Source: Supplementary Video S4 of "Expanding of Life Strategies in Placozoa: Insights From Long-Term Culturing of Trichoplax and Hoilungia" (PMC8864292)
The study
The authors kept four placozoan species (haplotypes H1, H2, H4 and H13) in clonal culture for years, varied their food, and recorded body forms, behaviour and non-sexual reproduction. Placozoans are tiny, flat, ciliated marine animals.

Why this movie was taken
It documents a "swarmer", a very small juvenile form (about 15-30 µm across elsewhere in the paper), from Trichoplax sp. (H2). H2 was routinely kept at 24°C in artificial seawater in Petri dishes, usually with the green alga Tetraselmis marina, sometimes with other algae or rice grains. The movie appears to be transmitted light in a single panel. No stain or fluorescent marker is mentioned, so colours are presumably natural or optical. No treatment is stated. No scale bar, clock or frame interval is given. The swarmer is presumably the large round granular body near the centre; the surrounding material is not identified.

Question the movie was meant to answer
What does an H2 swarmer look like, and what, if anything, does it do over time?

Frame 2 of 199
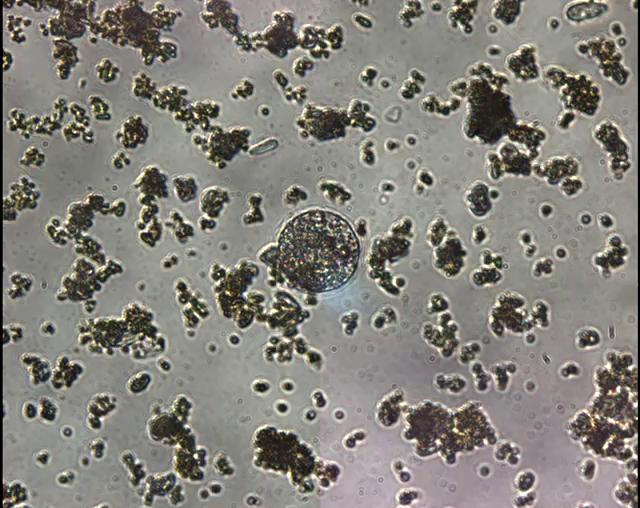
The swarmer is a juvenile Trichoplax produced without sex, small enough to be carried or to glide away from its parent and found a new individual. An adult placozoan has no muscles, no neurons and no gut. It is a flat sandwich of ciliated upper and lower epithelia around a layer of fibre cells. Beating cilia move it, and lower-side gland and lipophil cells digest algae externally. A swarmer is thought to carry the makings of this body in a compact ball, and the movie asks whether that ball moves, reshapes or stays at rest.

At this moment the presumed swarmer is rounded up, with a smooth, nearly circular edge, as expected if a continuous surface layer is holding it under even tension. Densely packed refractile granules fill it, probably inclusions and vesicles in its cells, though individual cells and cilia cannot be resolved. A thin pale border lies outside the edge; it could be a clear coat or a ciliary fringe, but also a phase-like halo. A small pointed body touches one side, either a protrusion or an adhering particle. The surrounding clumps are probably algae, microbes and detritus, and so potential food. One frame cannot show whether the cilia are beating.

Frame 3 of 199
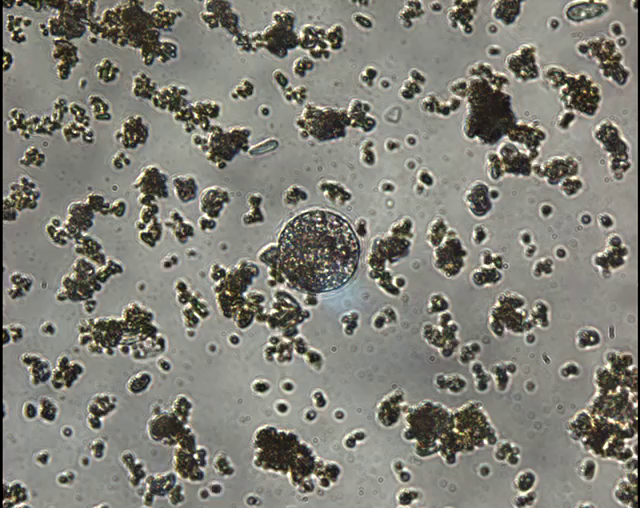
The swarmer holds its place and its round shape over this single frame step. Its edge stays smooth, and the pointed body stays attached at the same side. The clumps and single particles around it, including those close to its surface, also keep their positions, so there is no sign yet of gliding or of a ciliary current strong enough to stir its neighbours. That does not mean the cilia are idle: a placozoan cilium is too thin to resolve here, and the unknown frame interval may be shorter than one beat.

The speckle of the granules inside differs slightly between the two frames. Granules shifting within or with their cells could do this, but the background tint also changes across the field, so image processing may explain it and I would not call it movement yet. Granules that keep rearranging inside a steady outline would be the sign to look for.

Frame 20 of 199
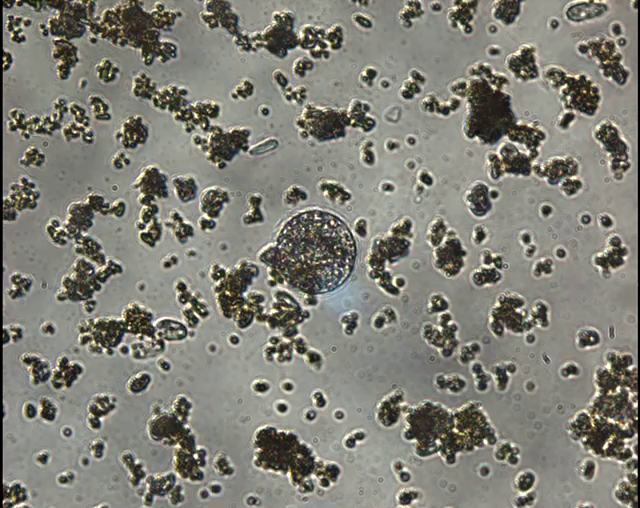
The swarmer keeps its granules in slow local motion without spinning. Bright granules under its rim hold their places inside the round outline for many frames, and its overall rotation is no more than a degree or two. Yet the finer speckle shifts a little at each step and is largely redrawn after five to ten, while the texture of fixed clumps nearby stays the same, so the motion is real. Cells or inclusions churning within the ball would do this, as would slight tilting. In feeding adults, fibre-cell inclusions are known to churn slowly (PMC4558020), although nothing shows feeding here.

The swarmer has also edged about 3% of its width toward the pointed body, which has neither moved nor turned and so is more likely an adhering particle than a protrusion. Small bright specks on the opposite side drift away from the ball, the nearer one lingering at its rim. The water is therefore moving against the swarmer's shift, driven either by a general current or by its cilia.

A separate oval microbe has emerged from a nearby clump and swivels beside it. Its neighbours stay still, so it probably moves under its own power, perhaps a small protist.

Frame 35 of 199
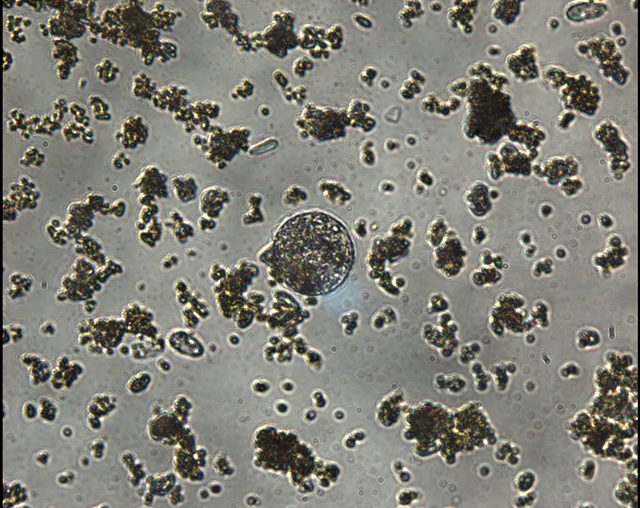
The swarmer is slowly creeping toward the pointed body and now pivots as it goes, by roughly 10 degrees in all. Its whole outline moves a few percent of its width and stays almost circular, so it is shifting as a unit instead of flattening into the adult sheet. Cilia pushing unevenly are the likeliest drive. The water is not carrying it along: loose bright specks drift the other way, at about 1-2% of the ball's width per frame, while the settled debris stays put. Its granules also keep shifting locally, more than the slow pivot explains, so some churning or tilting continues.

The pointed body's tip stays where it was while the swarmer's edge advances over its base, leaving less of it exposed. That further favours a separate particle fixed to the dish over an outgrowth of the swarmer. The overlap does not show feeding or engulfment.

The oval microbe has pulled further clear of its clump, turning as it goes. Its stiff outline and smooth travel would fit a gliding diatom, though its identity remains a guess.

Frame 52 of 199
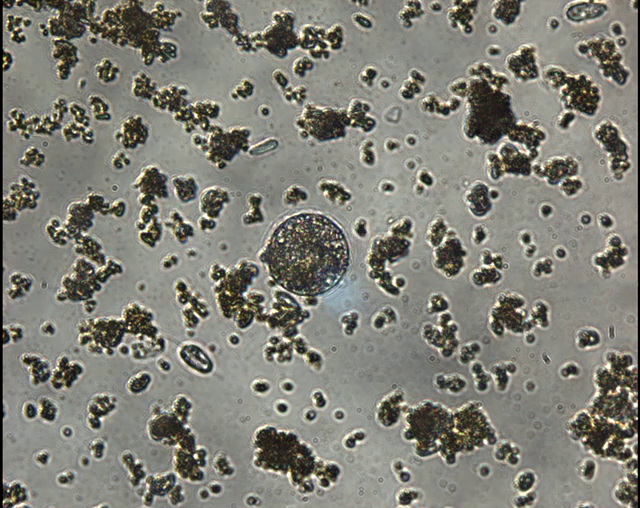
The swarmer stays almost still for most of this interval and then advances in its last third, so its creeping comes in bouts. The whole ball shifts about a twentieth of its width toward the pointed body and pivots about another 10 degrees in the same sense as before, while the debris keeps its place and its outline stays round. Cilia that push in changing directions would probably give such uneven progress, as would a brief loss of grip on the dish. Loose specks still drift the opposite way, so it advances against any current.

Its granules keep shifting gradually even while the outline is parked, so this local motion does not depend on travel. Churning inside or small tilts would fit; the slow pivot is far from steady spinning.

The advancing edge now covers all but a nub of the pointed body, whose tip has hardly moved. That still favours a fixed particle, although a protrusion shortening as the ball advances would look similar.

The oval microbe travels more steadily away from its clump, turning as it goes. A bright stripe now runs along its length, perhaps because it has rolled, which would suit a diatom. Faint threads lie behind and ahead of it, though, and would fit flagella better.

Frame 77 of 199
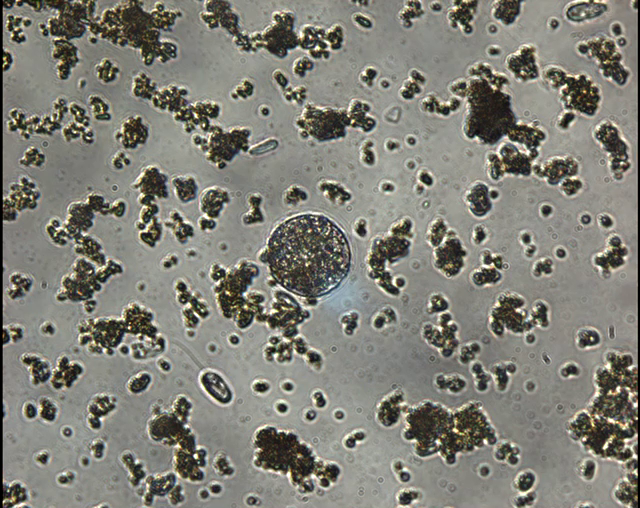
The swarmer now reverses, which argues against steady creeping. It edges over the pointed body in the first third, then backs off a little farther than it advanced and nearly settles. The settled debris stays put. The withdrawal goes the same way as the loose specks drifting in the water, so the current may push the ball back whenever its ciliary thrust weakens. Its outline stays round and it pivots only a few degrees overall, while its granules go on shifting locally as churning or slight tilting would produce.

The pointed body is almost hidden by the advance and reappears as the swarmer withdraws, so it is most likely a fixed particle being covered and uncovered, with no sign of uptake.

The oval microbe glides on, and a curved thread now trails clearly from its rear, with a fainter one sometimes visible ahead. I would revise the diatom guess: a stiff oval cell with a lengthwise stripe, perhaps a groove, and a thread at each end better suits a flagellate, perhaps a euglenid gliding on its posterior flagellum. A mucilage strand remains possible for the trailing thread.

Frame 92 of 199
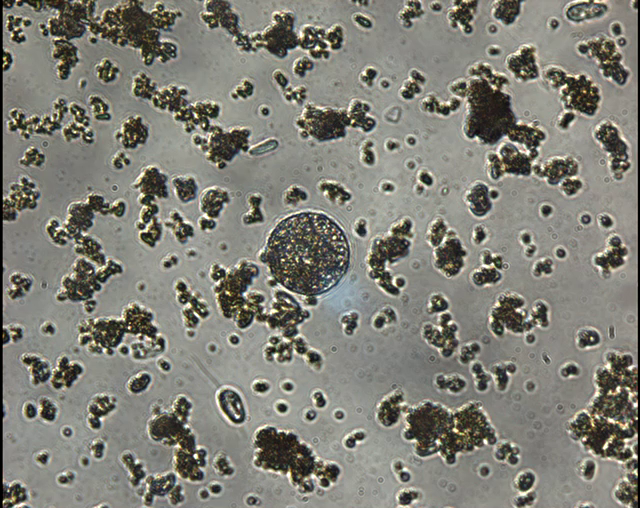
The swarmer stays almost parked after its reversal, shifting by only about two percent of its width, mostly sideways along the pointed body and not clearly back over it. It does not rotate measurably, yet its granules keep shifting little by little inside a steady round outline, so the local motion goes on while net travel has nearly stopped. Cells or inclusions churning inside, or slight tilting, would do this. Loose specks continue to drift past on the far side, so cilia or adhesion probably hold the ball against the current. It shows no flattening or budding, and the pointed body keeps its place.

The oval microbe glides on by a little over half its length and swings its long axis toward its new heading. The trailing thread moves forward with it, straightens and keeps about the same visible length. A mucilage strand left on the dish should lengthen instead, so a towed flagellum is now more likely, though a short dragged strand could behave similarly.

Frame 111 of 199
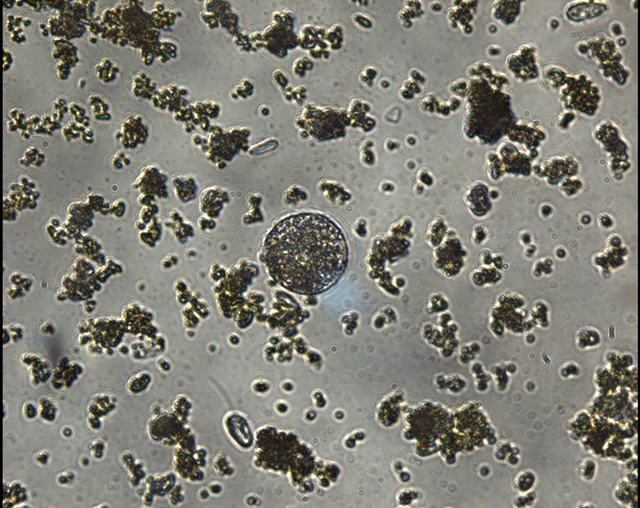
The swarmer creeps back toward the pointed body by about 2% of its width, mostly early in the interval, then stays nearly parked. It partly covers the particle's base again while the nearby debris holds its place. Loose specks still drift the opposite way, so this small advance is not the water carrying it. Its granules keep shifting gradually inside a round outline with only a degree or so of overall rotation, which fits churning or slight tilting better than spinning. It shows no flattening, budding or feeding.

The oval microbe glides about two-thirds of its length, swings sideways and back, and ends with its front at the edge of a large clump. Its thread bends as it follows, and the far end advances with the cell; a towed, flexible flagellum fits this better than mucilage fixed to the dish.

A dark blur appears in the latest frame only, over debris well away from the swarmer. It could be a fast swimmer passing out of focus, but one frame cannot identify it.

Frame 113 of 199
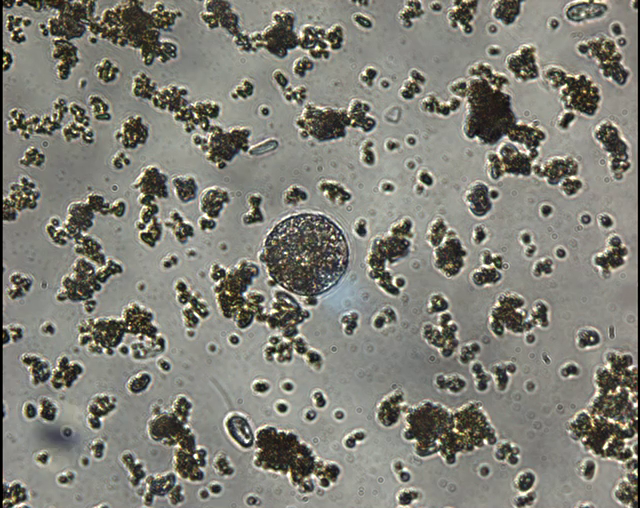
The swarmer stays parked over these two frame steps, moving by no more than about a hundredth of its width. Most of its granule pattern carries over from step to step, with small local shifts, so it is neither spinning nor reshaping, and nothing suggests feeding.

The dark blur now looks like a real swimmer above or below the focal plane. It leaves its place over the debris, shows faintly at the field's edge, then reappears below its starting point. Its steps are roughly half and then a little over one swarmer width per frame, far faster than the drift of loose specks, and its long axis swings round as its course changes. A current is therefore unlikely, and a flagellate or ciliate under its own power is the best guess. The alga Tetraselmis swims this way, but the blur hides any identifying detail.

The oval microbe stays with its front against the clump, its thread little changed, so its glide has paused.

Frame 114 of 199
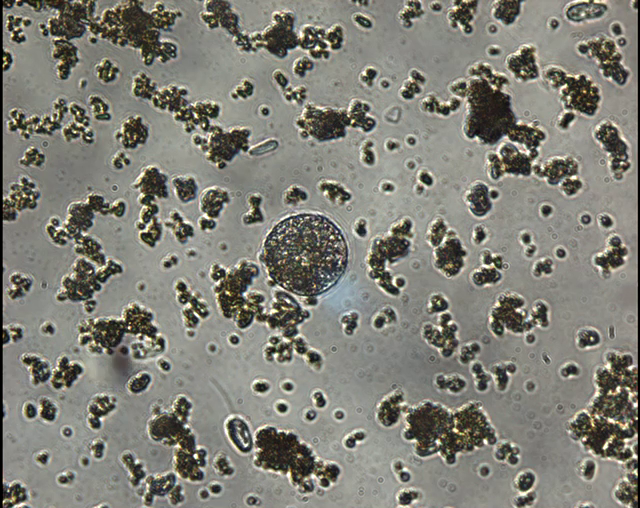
The out-of-focus swimmer turns sharply and heads inward, crossing a little over one swarmer width in this single step. It had been travelling along the outer debris; now its blur lies beside a clump on the way toward the swarmer, and its long axis has swung from roughly crosswise to upright. The particles it leaves and those it reaches stay put, so it is almost certainly driving and steering itself, probably with flagella or cilia. The blur is also smaller and fainter, perhaps because the cell has tilted or changed depth. It still cannot be identified.

The swarmer does not visibly respond. It remains parked and round, and most of its granules keep their places over this step.

The oval microbe creeps about a tenth of its length along the edge of its clump and swings slightly. The pause I noted may therefore be an obstacle deflecting a still-active glider.

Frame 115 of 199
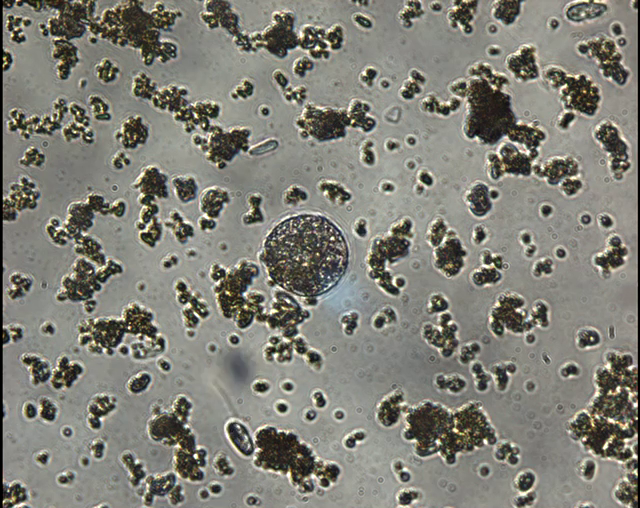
The out-of-focus swimmer keeps heading inward, covering about 1.4 swarmer widths in this one step, at least as far as in any step so far. Its blur now lies in open water just off the tip of the oval microbe's thread, roughly one swarmer width from the swarmer's edge. It looks darker and more compact than before, probably because the cell has moved nearer to focus or tilted. If the swarmer is the published 15-30 µm wide, the step spans roughly 20-40 µm, though the unknown frame interval rules out a speed. The settled particles along its path stay put, which again fits self-propulsion by flagella or cilia.

The swarmer stays parked and round, its granules shifting only slightly in place, with no visible response to the swimmer.

The oval microbe slides a little under a tenth of its length along its clump and tilts slightly. Its thread's far end advances too, again suggesting a towed flagellum.

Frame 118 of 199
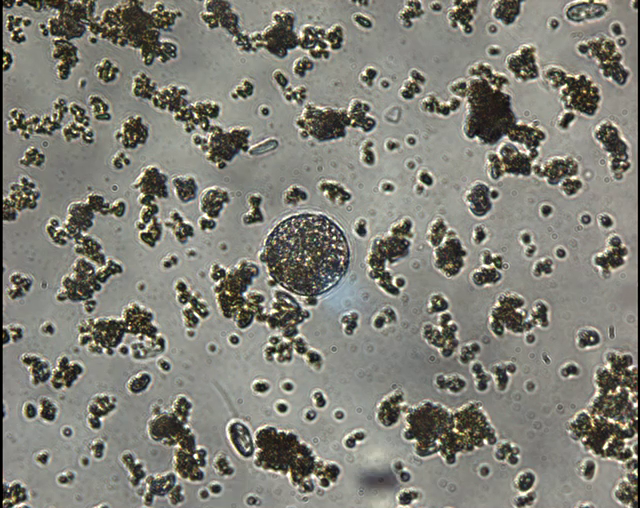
The out-of-focus swimmer does not go on toward the swarmer: it turns away, speeds past the oval microbe, and then turns again and slows. It covers roughly 1.3 swarmer widths in the first step and about 1.5 in the second, rounding the far side of the microbe's clump. In the last step its net shift is only about a quarter of a width, and its long axis now lies crosswise. It may have braked or reoriented its flagella or cilia, though a quick loop between frames would give the same small shift. A paler patch now beside the dark blur probably reflects a change of tilt or depth. Its earlier approach therefore looks like wandering, with no sign of attraction to the swarmer.

The swarmer stays round and parked, shifting by about a hundredth of its width while its granules move slightly in place. The oval microbe barely advances and swings slightly against its clump, its thread undisturbed by the passing swimmer.

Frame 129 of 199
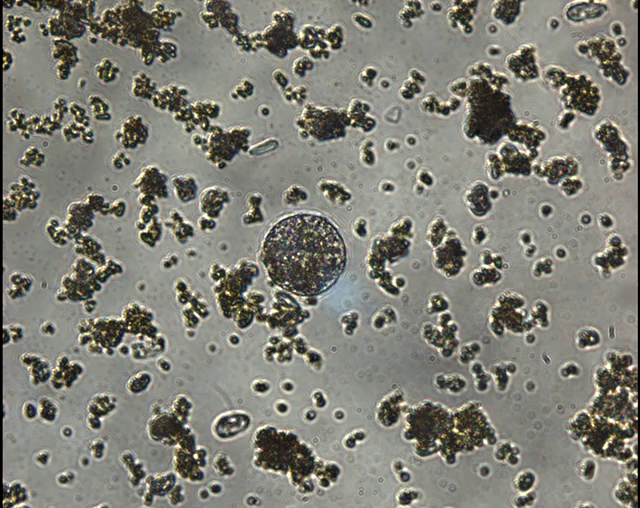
The oval microbe breaks off its contact with the clump by jerking backward and pivoting. It stays pressed there for over half the interval, then over about three frames backs off about 0.4 of its length toward its trailing thread. Its front swings from the clump toward open water, and by the end its axis has turned roughly a right angle. The thread's far end barely moves while its visible length shortens, so a flagellum bending, or holding the dish and pulling, probably hauled the cell back. *Anisonema*-like euglenids are known for jerking back on a long posterior flagellum in this way, which strengthens the flagellate reading, though not the identity.

The swarmer rocks by about 4% of its width: toward the pointed body, back, then toward it again, ending with the body almost covered, while settled debris stays put. Unevenly balanced cilia working against the drifting water could do this. It remains round and does not spin, and its granules keep shifting locally.

The out-of-focus swimmer has gone, by leaving the field or changing depth.

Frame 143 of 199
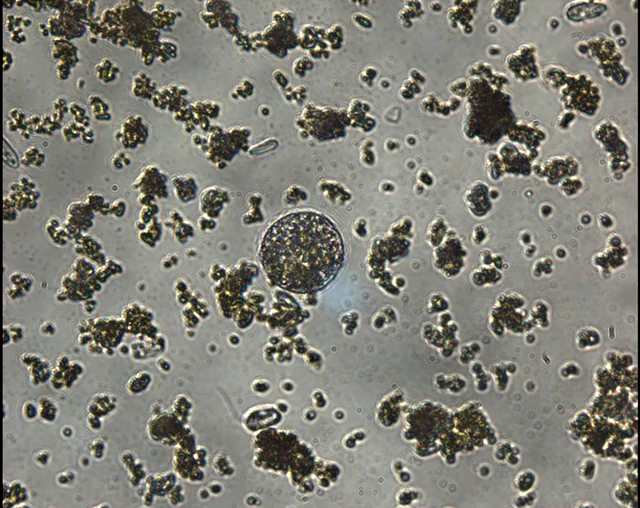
The oval microbe recovers from its backward jerk and glides forward again, so that retreat was brief. It swings its front one way and then back while covering about two-thirds of its length, then slows to a creep in the gap between its large clump and a small particle. A flagellate that jerks back, reorients and tries again would behave this way. Its thread's far end stays nearly in place while more of it shows, so a bent flagellum is probably straightening. A mucilage strand being paid out fits this phase too, although it explains the backward jerk less well.

The swarmer moves on over the pointed body, by about 4% of its width, and now hides it, while the settled debris stays put. The bout runs against the drift of loose specks, so uneven ciliary thrust is still the likeliest drive. It stays round without spinning, its granules shifting locally, with no flattening or budding.

A slender oval cell appears at the field's edge in the last two frames, probably another motile protist.

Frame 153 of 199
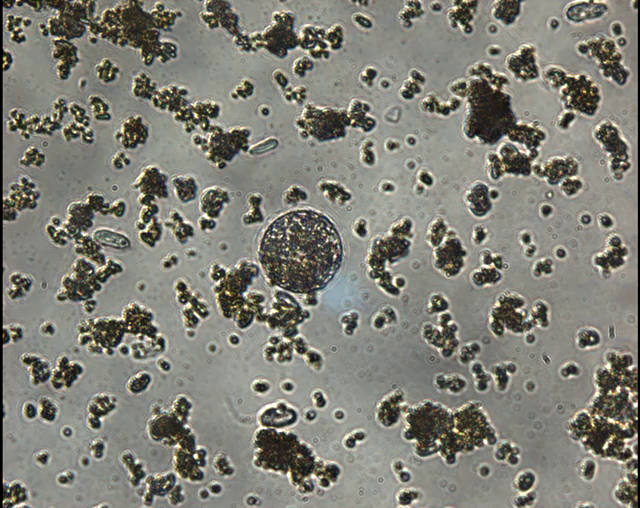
The slender cell that had just appeared proves to be a motile protist. It creeps in from the field's edge, darts nearly one swarmer width in about two frames onto a debris clump, then slows sharply and emerges on the side facing the swarmer. Its axis swings from near upright to nearly crosswise, while the clump stays put, so it is driving and steering itself and passing over or under the debris. Flagella or cilia are likely, and the slowing may come from contact. Nothing shows that it is drawn to the swarmer.

The oval microbe glides on by about 0.4 of its length, levelling its axis as it slips between its clump and the small particle, which it now partly overlaps without displacing. Its thread's far end edges forward, again favouring a towed flagellum over fixed mucilage.

The swarmer creeps on by about 2% of its width in the direction that has buried the pointed body, and stays round. Its granules still shift locally without overall rotation, and it shows no visible response to the newcomer.

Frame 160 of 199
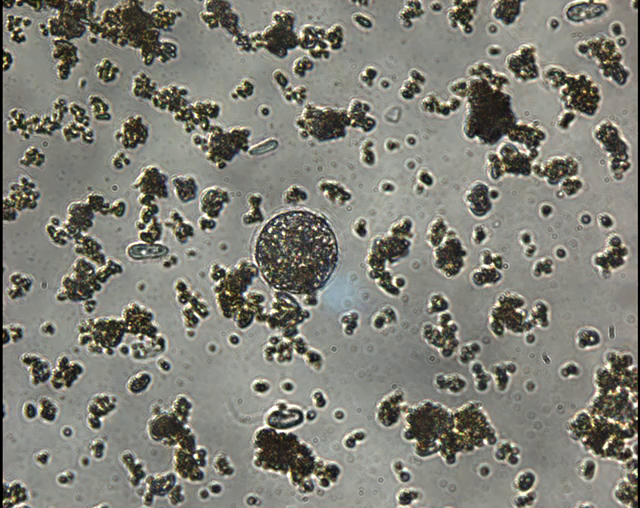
The slender protist finishes its run by meeting debris and stopping. It glides about one body length across the open water, fairly evenly, levelling its axis as it goes, then halts in the later half with its flank against the tip of a particle chain. Neither the chain nor the settled particles move. Contact probably stalled or arrested its propulsion. Its interior now shows bright bodies, perhaps because it has rolled or come into sharper focus. No flagellum is visible, so a pennate diatom carrying oil droplets is also plausible, although its earlier dart would be fast for one.

The swarmer stays nearly parked at first, then slides about 5% of its width, mostly in the last two steps, onward in the direction it has been creeping. The pointed body is already hidden under it. Debris stays put and loose specks drift the other way, so this looks like another bout of unbalanced ciliary thrust. The ball remains round, and its granules shift locally without spinning.

The oval microbe creeps forward by nearly a fifth of its length, its thread little changed.

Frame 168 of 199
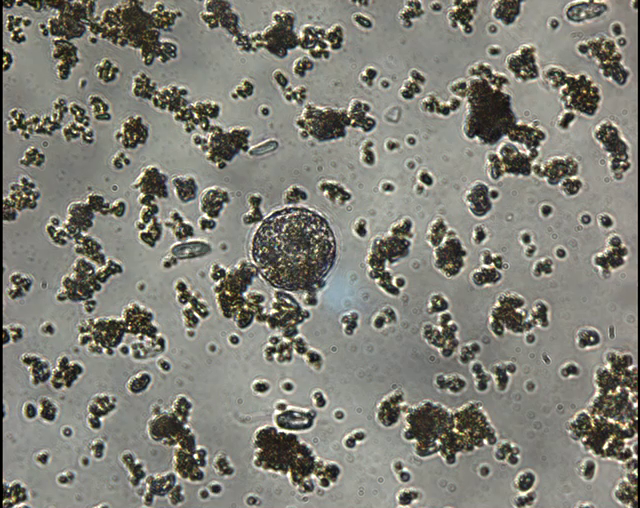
The slender protist's stop was only a pause, so contact did not end its run. It rests against the particle chain for nearly half the interval, eases off, then accelerates past it, covering about one body length in all. It tilts slightly as it leaves, and its bright bodies become less distinct, probably because it rolls or changes depth. The chain stays behind, which fits restarted propulsion by a flagellate or a gliding diatom. It now lies about half a swarmer width from the swarmer, but an unchanged heading does not show attraction.

The swarmer creeps onward by about 5-6% of its width, mostly after the first third, veering slightly away from the clump beneath it. Its trailing edge uncovers a small dark particle that stays fixed to the dish, so the ball rides over settled objects without sweeping them along. The pointed body stays hidden under the leading side. Loose specks still drift the opposite way. The ball remains round, its granules shifting locally, without flattening or budding.

The oval microbe creeps on by about a quarter of its length, past a particle that stays put.

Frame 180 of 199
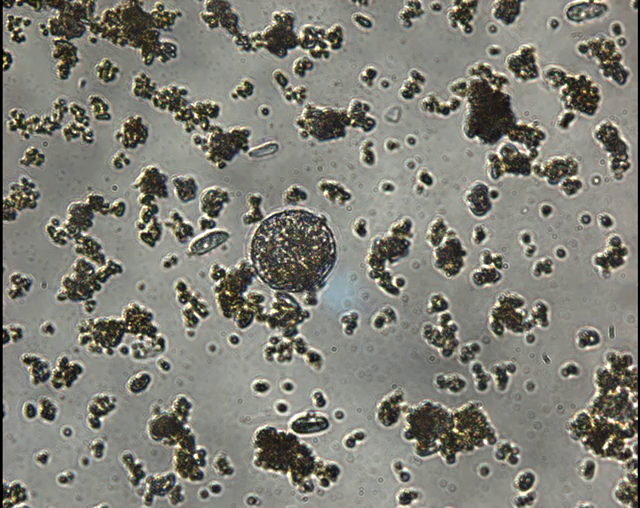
The slender protist steers as it nears the swarmer, moving in fits: it glides forward, slips back a little while tipping its front up by some 20-30 degrees, holds, then edges on, a net advance of about 0.4 of its length. Its front now lies roughly a quarter of a swarmer width from the ball, yet the tilt points it toward the ball's upper flank, so attraction is still unproven. Stop, reversal and pivot with nothing visibly touching it suit a flagellate reorienting, although gliding diatoms also reverse almost instantly (PMC11420354).

The swarmer first creeps on by about 5% of its width, uncovering a second fixed particle at its trailing edge, then recoils by a similar amount in the direction the loose specks drift. Its thrust probably weakened or turned and the water helped push it back. The recoil follows the protist's approach, but the swarmer has recoiled before with no cell near it, so this need not be a response. It stays round without spinning, its granules shifting locally.

The oval microbe advances about 0.4 of its length, barely creeping at first and fastest at the end, as it clears the gap between the clump and the small particle. Contact was probably slowing it, and its thread still trails behind.

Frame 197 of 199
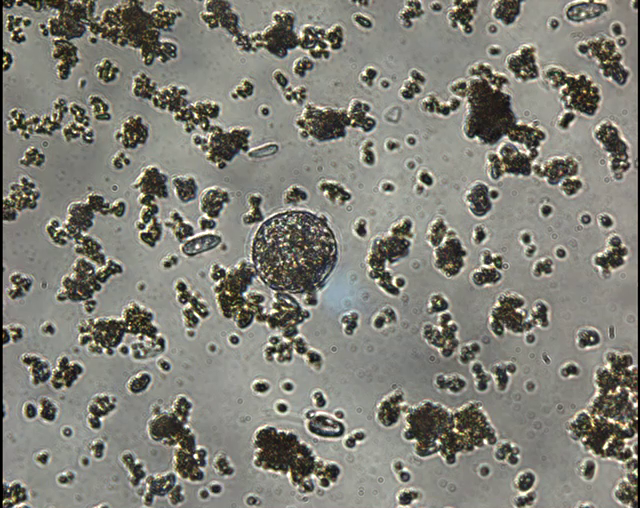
The slender protist backs away from the swarmer, which further weakens any case for attraction. It stays parked for about the first half, then retreats tail-first by roughly a fifth of its length, levelling slightly. Nothing visibly touches it. A slow reversal along its own axis by a stiff cell is familiar in raphid diatoms (PMC11420354), so I would now weigh that reading about equally with a flagellate; its earlier dart still favours the latter.

The swarmer drifts a further 3% of its width or so in its recoil direction during the first third, settling slightly toward the clump beneath it, then nearly stops. It partly re-covers the fixed particle it had lately uncovered at that edge, without moving it. It stays round and does not rotate measurably, while its granules keep shifting locally. It shows no flattening, budding, feeding or clear response to the passing protists.

The oval microbe advances about 0.4 of its length into the open water beyond the gap, turning its front by some 15-20 degrees, so it is still steering under its own power.

